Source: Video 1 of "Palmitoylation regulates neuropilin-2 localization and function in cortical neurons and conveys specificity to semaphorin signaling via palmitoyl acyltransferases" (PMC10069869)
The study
The authors examine the semaphorin co-receptors neuropilin-2 (Nrp2) and neuropilin-1 in mouse cortical neurons, and test what palmitoylation, the attachment of a fatty acid to cysteines, does for their localization and function.

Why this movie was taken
It is part of the live imaging of surface Nrp2 in cultured neurons, here the wild-type protein, to which cysteine mutants are compared elsewhere. A primary cortical neuron (cultures made from embryonic day 14.5 mice) expresses pHluorin-tagged wild-type Nrp2. pHluorin is a pH-sensitive GFP: bright at neutral pH, as at the cell surface, and not fluorescent in acidic vesicles (pH below 6), so green reports mainly surface Nrp2. Red is probably dsRED made from the same plasmid and filling the cell; the caption does not name it. Single panel, time-lapse on a confocal microscope. Frame interval and total duration are not stated, and no clock is visible in the frames supplied. No drug or ligand treatment is mentioned. Scale bar 8 µm.

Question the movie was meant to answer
How is wild-type Nrp2 distributed along the plasma membrane of a living cortical neuron over time?

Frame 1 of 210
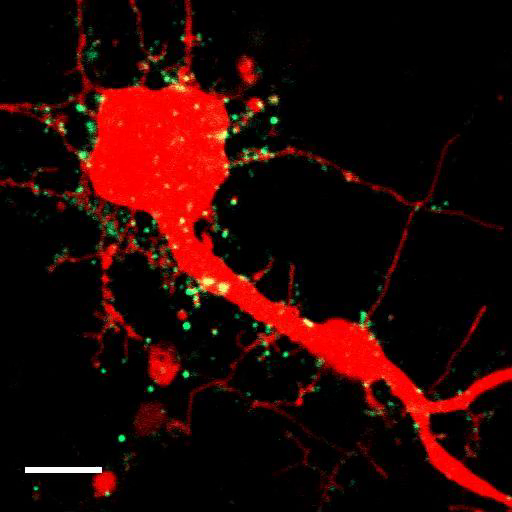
This cortical neuron carries neuropilin-2 (Nrp2), a single-pass receptor that binds secreted semaphorins such as Sema3F and signals through plexin partners. In cortical pyramidal neurons, other work shows that Sema3F acting through Nrp2 prunes spines on the proximal apical dendrite, so where the receptor sits helps decide which part of the cell responds. Secretory vesicles deliver Nrp2 to the membrane and endocytosis removes it. The pHluorin tag should brighten on exposure to neutral medium and go dark in acidic vesicles. Palmitoylation may steer this traffic or hold the receptor in membrane domains, and this wild-type cell sets the reference for the cysteine mutants.

At the start, the neuron has a broad soma, a thick, branching process that is probably its main dendrite, and many thin neurites and filopodia. Its surface Nrp2 is clustered rather than evenly spread: discrete puncta, many well under a micrometre across, gather at the soma margin, the bases of thin neurites and the flank of the proximal process, where a few are especially bright. Puncta over the soma could lie on its surface or in near-neutral internal compartments, and the intense cell fill may hide dim, diffuse receptor. Isolated puncta beside the cell probably sit on unresolved fine processes or shed membrane. One frame cannot show which clusters are stable.

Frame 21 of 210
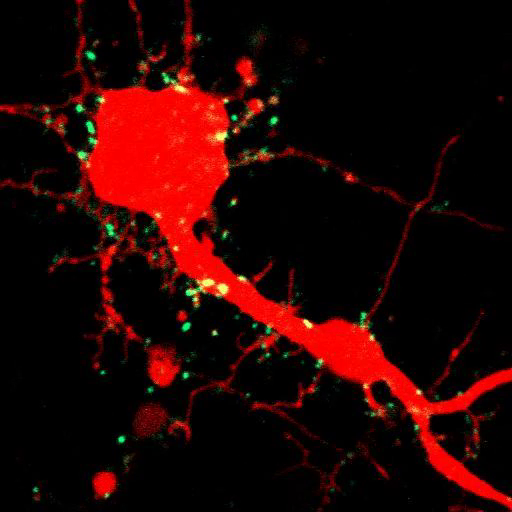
Much of the brightest surface Nrp2 stays in place over these 20 frames, which suggests that these clusters are held rather than diffusing freely. The pair on the flank of the proximal process, the adjoining group at its edge and several soma-margin puncta keep their positions. Local anchoring, slow-moving membrane domains or balanced delivery and removal could each explain this; palmitoylation might contribute, but this wild-type cell alone cannot test that. The isolated puncta also hold position, so they are probably attached to the substrate or to fine processes rather than floating.

Weaker signal is less constant. Hazy patches beside the soma and near a neurite now appear as compact spots, while several dim puncta fade. Receptor clustering, exocytosis, endocytosis or a small focus shift could cause this, and bleaching could add to the fading. Meanwhile, the soma and main process keep their shape, but a thin side process near the distal branch point gains a small bead, perhaps cytoplasm or cargo moving along it.

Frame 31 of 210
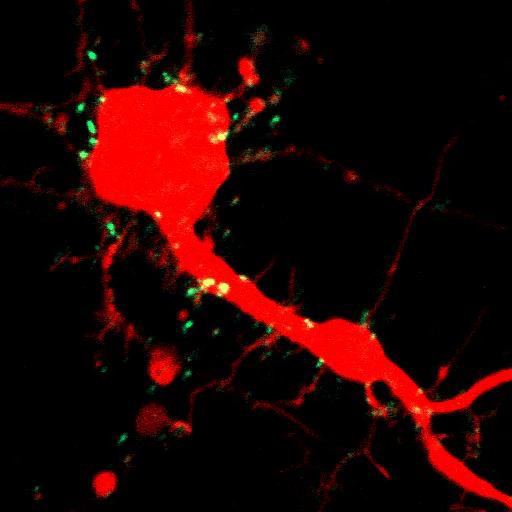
Nrp2's strongest clusters persist along the soma margin and the flank of the proximal process, extending the evidence that the receptor is held in long-lived sites. The bright pair on the flank keeps its spacing, as does the row beside the soma. At the opposite soma margin, one bright cluster now looks double; receptor-rich domains could be separating, or a second one may have come into view.

Many dim puncta and the fine neurites fade together while a rounded body beyond the soma brightens, so a focus shift probably explains most of this loss. It cannot be read as endocytosis or neurite retraction.

The bead on the thin side process near the distal branch point has moved toward the parent shaft, strengthening the idea of a travelling swelling of cytoplasm or cargo. It carries cell fill but no obvious surface Nrp2, so it does not show receptor transport; any Nrp2 in acidic vesicles would be dark.

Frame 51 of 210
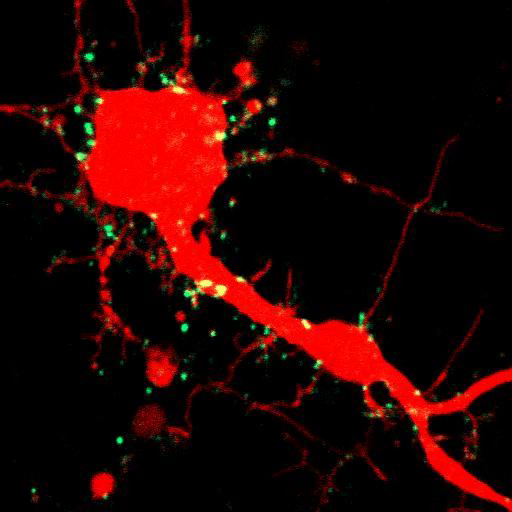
Nrp2 turns out to be spread over more of this neuron than the last frame suggested, as many small clusters lying along fine neurites and beneath the proximal process as well as the large ones at the soma margin. These small puncta and the thin neurites sharpen together late in the interval, after fading slightly, so focus returned rather than receptor being inserted everywhere at once. This supports the earlier reading that their loss was not endocytosis or retraction. More puncta also appear over the soma; because the substrate-level neurites are now sharp, these probably lie on or near its lower membrane.

The row beside the soma and the bright pair on the proximal flank persist through the shift, strengthening the case for long-lived receptor sites. The apparently doubled cluster is now mainly one bright spot, so its partner probably sits at another depth, and I would no longer favour domain separation. The bead near the distal branch point has flattened into a spindle-shaped swelling and no longer advances steadily, having halted about 2 µm short of the parent shaft, so its cytoplasm or cargo has probably stalled or spread there.

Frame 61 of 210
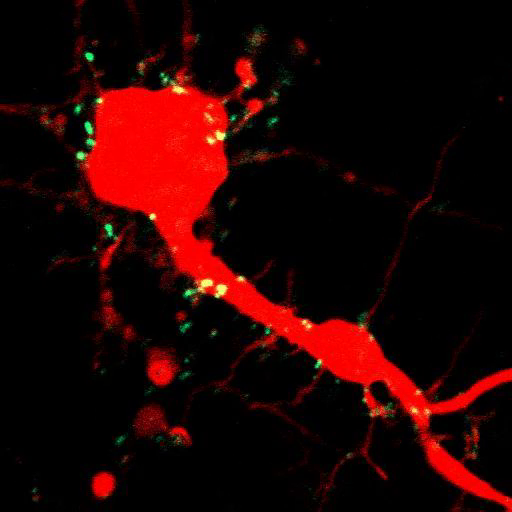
Nrp2's strongest surface clusters remain in place while the focus moves off the substrate again, so this interval says more about receptor depth than about traffic. Thin neurites fade together with the fine puncta along them and most of the small puncta over the soma. That shared loss supports placing these soma puncta on or near the lower membrane, and it is not evidence of endocytosis.

At the opposite soma margin, the bright cluster again has a distinct partner, and elongated receptor patches sharpen nearby. The partner's return with the focal change strengthens the view that it sits at another depth; the patches could lie on the sloping cell surface or in near-neutral compartments just inside. The soma-side row and proximal pair stay bright, adding to the case for persistent sites. At the distal branch point, two Nrp2 puncta brighten, as they did when focus last rose and not when it fell, so they probably sit high on the shaft and need no local delivery.

The swelling on the thin side process now adjoins the parent shaft, so its cytoplasm or cargo seems to have completed its inward journey, still without visible surface Nrp2.

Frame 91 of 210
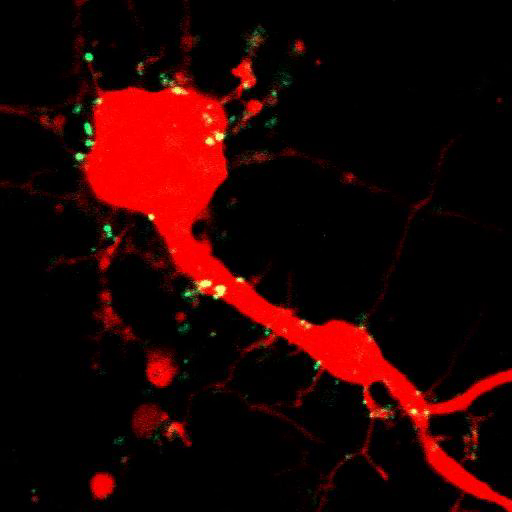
Surface Nrp2 keeps its arrangement while the neuron's fine processes change around it. The soma-side row, the paired clusters at the opposite margin and the bright pair on the proximal flank all hold their places, so these sites are outlasting local changes in cell shape. This fits anchoring or slow turnover within fixed domains, although receptor could still exchange within each cluster unseen.

Fine neurites and weak puncta dim together midway and then partly recover, again favouring focus over receptor removal and reinsertion. The puncta at the distal branch point remain without a clear build-up, so delivery there has no support.

Late in the interval, a swollen tip beside the soma becomes angular as it puts out a short side projection. Focus hardly changes at that moment, so actin-driven remodelling is the likelier cause. The Nrp2 punctum next to the tip stays, with no clear receptor gain accompanying the shape change. Away from the cell, a small arched body resting against a larger rounded one lengthens one arm into a tail. Diffuse Nrp2 lies in the hollow of the arch, brightens midway and by the end overlaps the cell fill, so this receptor is shifting on a moving body; whether the body belongs to this neuron is unclear.

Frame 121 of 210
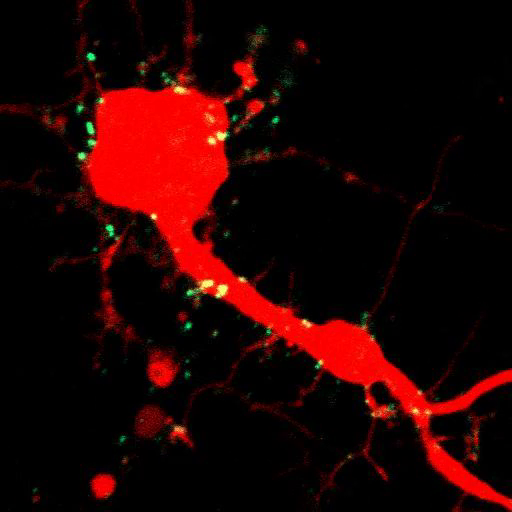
Surface Nrp2 stays at its established sites, but on the small tailed body it appears abruptly as a compact bright patch. Early in the interval this patch forms on the body's outer curve, where only faint, diffuse receptor overlapped the cell fill before; it then overlaps the fill again and dims, remaining brighter than at the start. Fine neurites keep nearly the same sharpness, so a shift of the whole focal plane cannot account for the onset. The body rolling over or moving in depth is the likeliest cause, because the receptor also changes sides; sudden exposure at neutral pH is possible.

On the neuron, the soma-side row, the paired clusters at the opposite margin and the bright pair on the proximal flank keep their spacing; their slight common displacement with the whole cell is drift, not receptor transport. They still fit anchoring or balanced exchange.

The swollen tip beside the soma loses its side projection early, becoming smooth and elongated, then grows a blunter lobe on the same side. With focus steady and the nearby soma edge barely changed, this favours real remodelling, probably actin-driven. The Nrp2 punctum at its base persists throughout.

By the end, hazy Nrp2 patches beside the soma and below the proximal process look compact again. Several sharpen at once, so a small focus change explains this better than fresh clustering or exocytosis.

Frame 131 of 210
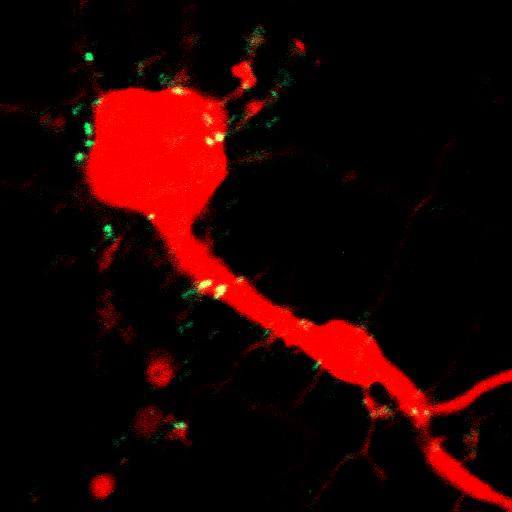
Nrp2 keeps its main surface sites while the focal plane rises off the substrate again, so this interval sorts receptor by depth more than it shows traffic. Fine neurites fade across the whole field, and the small Nrp2 puncta beneath the proximal process blur into faint smears in place. Endocytosis would be expected to darken sites individually, without blurring them alongside the neurites.

The main spots of the soma-side row, the pair at the opposite margin and the bright pair on the proximal flank stay distinct. These clusters therefore probably sit higher on the cell, or span more depth, than the fine puncta, and their persistence still fits anchoring or balanced turnover.

One site goes against the trend: Nrp2 on the small tailed body brightens again on the outer curve and becomes more compact as the body's cell fill weakens. Receptor on its upper surface coming into focus is the likeliest cause this time. The patch's first appearance came without a focal shift, however, so the body's own movement may contribute and local exposure at neutral pH cannot be excluded. The lobed tip beside the soma largely keeps its shape, with no further clear remodelling.

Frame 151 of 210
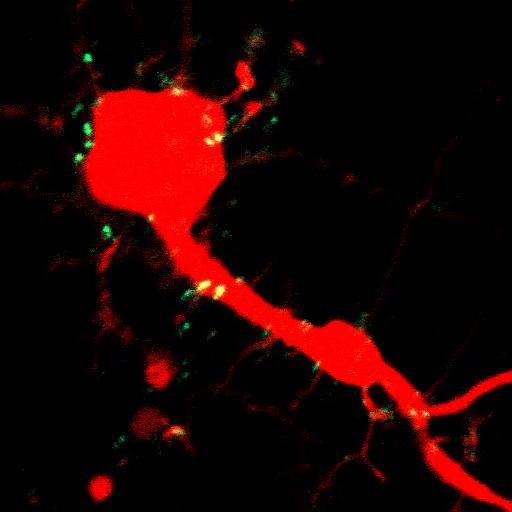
Surface Nrp2 remains at its long-lived sites while focus moves only part of the way back toward the substrate. Fine neurites reappear faintly along their earlier paths, and the smeared puncta beneath the proximal process partly regain brightness close to where they were. This partial recovery supports the earlier view that their fading was neither retraction nor endocytosis. The soma-side row, the opposite-margin pair and the proximal-flank pair keep their spacing, again fitting anchoring or balanced turnover.

The lobed tip beside the soma loses its side bulge late in the interval and becomes narrower and more elongated. Because the nearby soma edge barely changes, renewed actin-driven remodelling is plausible, although the focus shift could contribute. Nrp2 stays at the tip's base, again not following its outline.

On the small tailed body, Nrp2 first brightens to its strongest yet and overlaps the cell fill, while the neurites are still blurred. It then dims as the body stretches into a curved arch and the receptor moves from the outer curve toward the hollow. Dimming as focus falls fits receptor high on the body, but the change of side also points to the body moving or turning; local receptor traffic remains possible.

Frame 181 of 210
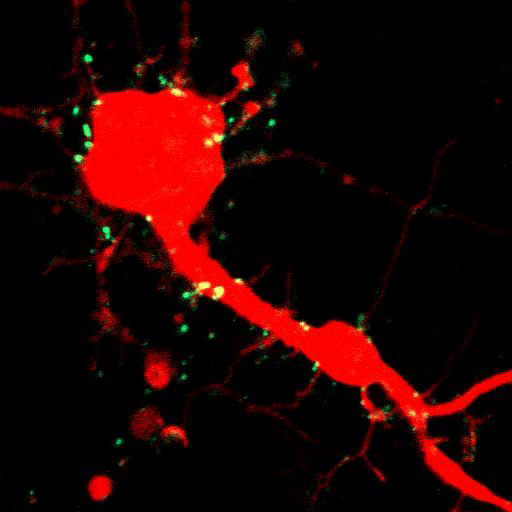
Surface Nrp2 keeps the same punctate map late in the movie, with the strongest clusters still at the soma margin and along the proximal process. The soma-side row, the opposite-margin pair and the proximal-flank pair hold their spacing and end about as bright as when focus lay at a similar depth around frame 61, so neither bleaching nor net receptor loss has visibly depleted them. This again fits anchoring or balanced exchange.

Late in the interval, hazy receptor beside the soma and below the proximal process resolves into compact puncta just as the fine neurites sharpen. Focus has settled nearer the substrate, so this is not a burst of exocytosis.

The swollen tip beside the soma widens gradually and regains an angular side projection. Such repeated reshaping probably reflects actin turnover, although its changing depth may exaggerate it. Nrp2 remains at its base.

The small tailed body again forms a curved crescent, as it did before its tail grew. Its Nrp2 moves into the crescent's hollow, brightens briefly and then fades to a weak haze as focus nears the substrate. Turning of the body and depth explain this more easily than receptor removal.

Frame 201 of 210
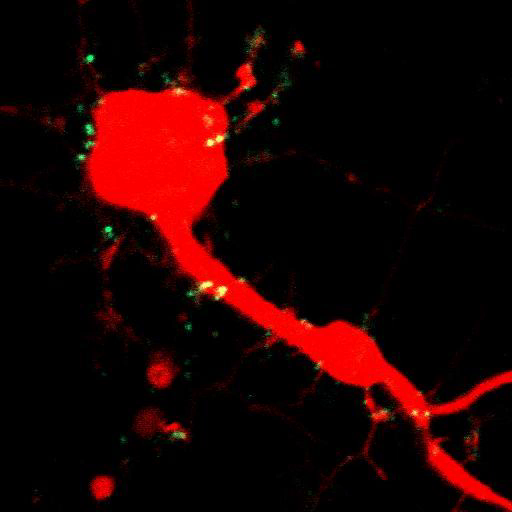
Surface Nrp2 keeps its established map, but the focal plane climbs off the substrate again, so most of the dimming here reports depth rather than receptor removal. The fine neurites fade together with the puncta along them and beneath the proximal process. The opposite-margin pair stays bright and distinct, and the proximal-flank pair holds its place. The soma-side row keeps its spacing but dims and softens to roughly half its earlier signal. When the neurites were last this blurred, around frame 131, the row stayed bright, so depth alone does not fully account for its fall; a local tilt or movement of that edge is possible, and so is partial receptor loss.

On the small tailed body, Nrp2 strengthens again midway and forms a clear patch in the hollow beside the cell fill. Its earlier weakening was therefore not lasting, and its renewed brightening as focus rises favours depth or rotation over endocytosis, although reinsertion remains possible.

The swollen tip beside the soma becomes more compact as its angular projection shrinks, while Nrp2 remains at its base. This fits continued reshaping, but focus may contribute.

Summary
Nrp2 is a semaphorin receptor whose surface position helps set where a neuron can respond. Vesicles deliver it and endocytosis removes it; the pHluorin tag shows mainly receptor at neutral pH. From frame 1, this neuron's surface Nrp2 forms discrete puncta, mostly 0.5–1 µm across as imaged, at the soma margin, along fine neurites and on the flank of the proximal process. The bright pair on that flank and the soma-side row (fully resolved by frame 21) keep their spacing through frame 201, as does the opposite-margin pair once resolved (clear from frame 61). This fits local anchoring or balanced exchange.

Weaker puncta fade and return with the fine neurites, sharp at frame 51 and dim at 91 and 201, so focus explains most of those changes. At matched focus (frames 61 and 181) the main clusters are equally bright, though the soma-side row dims unexpectedly at 201. No insertion or endocytosis event is certain. Early on, a swelling of cytoplasm or cargo, without visible Nrp2, travels inward along a thin side process and reaches the shaft by frame 61. A swollen tip beside the soma turns angular by frame 91, then smooth, lobed by 121, elongated by 151 and angular again by 181, while Nrp2 stays at its base. The 210 frames hold only 21 images, each repeated ten times, and their interval is unknown, so lifetimes can be given only in images.

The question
Wild-type Nrp2 is distributed as discrete clusters of unequal brightness, at the soma margin, on the main process, near its branch point and along thin neurites. The movie answers the question partly. Frames 1 and 51 best show the spread, because substrate-level neurites and puncta are in focus; frames 91, 151 and 201 show that the strongest sites persist. Focus shifts prevent reliable counts of weak puncta or their turnover, and the intense cell fill may hide diffuse receptor. Puncta over the soma could also be near-neutral compartments.

One wild-type cell cannot show whether palmitoylation causes the clustering. In the paper's companion bleaching movies, another wild-type neuron has a granular Nrp2 pattern over its soma, whereas the soma of a TCS-variant neuron is much smoother. In the wild-type cell, a bleached stretch of process drops to about 14% of its starting signal and regains only 17–19% over some 90 images. That favours slow exchange over rapid replacement, but each movie is one cell.

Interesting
First, many persistent Nrp2 puncta, including the soma-side row, lie just outside the visible cell fill. They could sit on membrane too thin to hold detectable filler, or on membrane left on the substrate. I am confident of the position, not the cause. A membrane dye with correlative electron microscopy would decide, and bleaching single clusters would test receptor exchange with the cell.

Second, Nrp2 stays at the base of the swollen tip while the tip changes shape. The base may be a membrane domain anchored independently of the tip's actin. Confidence is moderate: focus was nearly steady for the changes between frames 81 and 121, but shifts contribute later. Z-stacks with an actin reporter, and brief actin disruption, would test it.

Third, Nrp2 on the small tailed body passes from the hollow of its arch to a bright patch on the outer curve at frame 101, without a change in focus. It peaks around 141, returns to the hollow, weakens at 181 and strengthens again by 201. The body turning or moving in depth is likeliest; local receptor traffic is possible. Confidence is low. Volumetric imaging, with acid pulses to quench surface pHluorin and ammonium to reveal acidic receptor, would separate these.

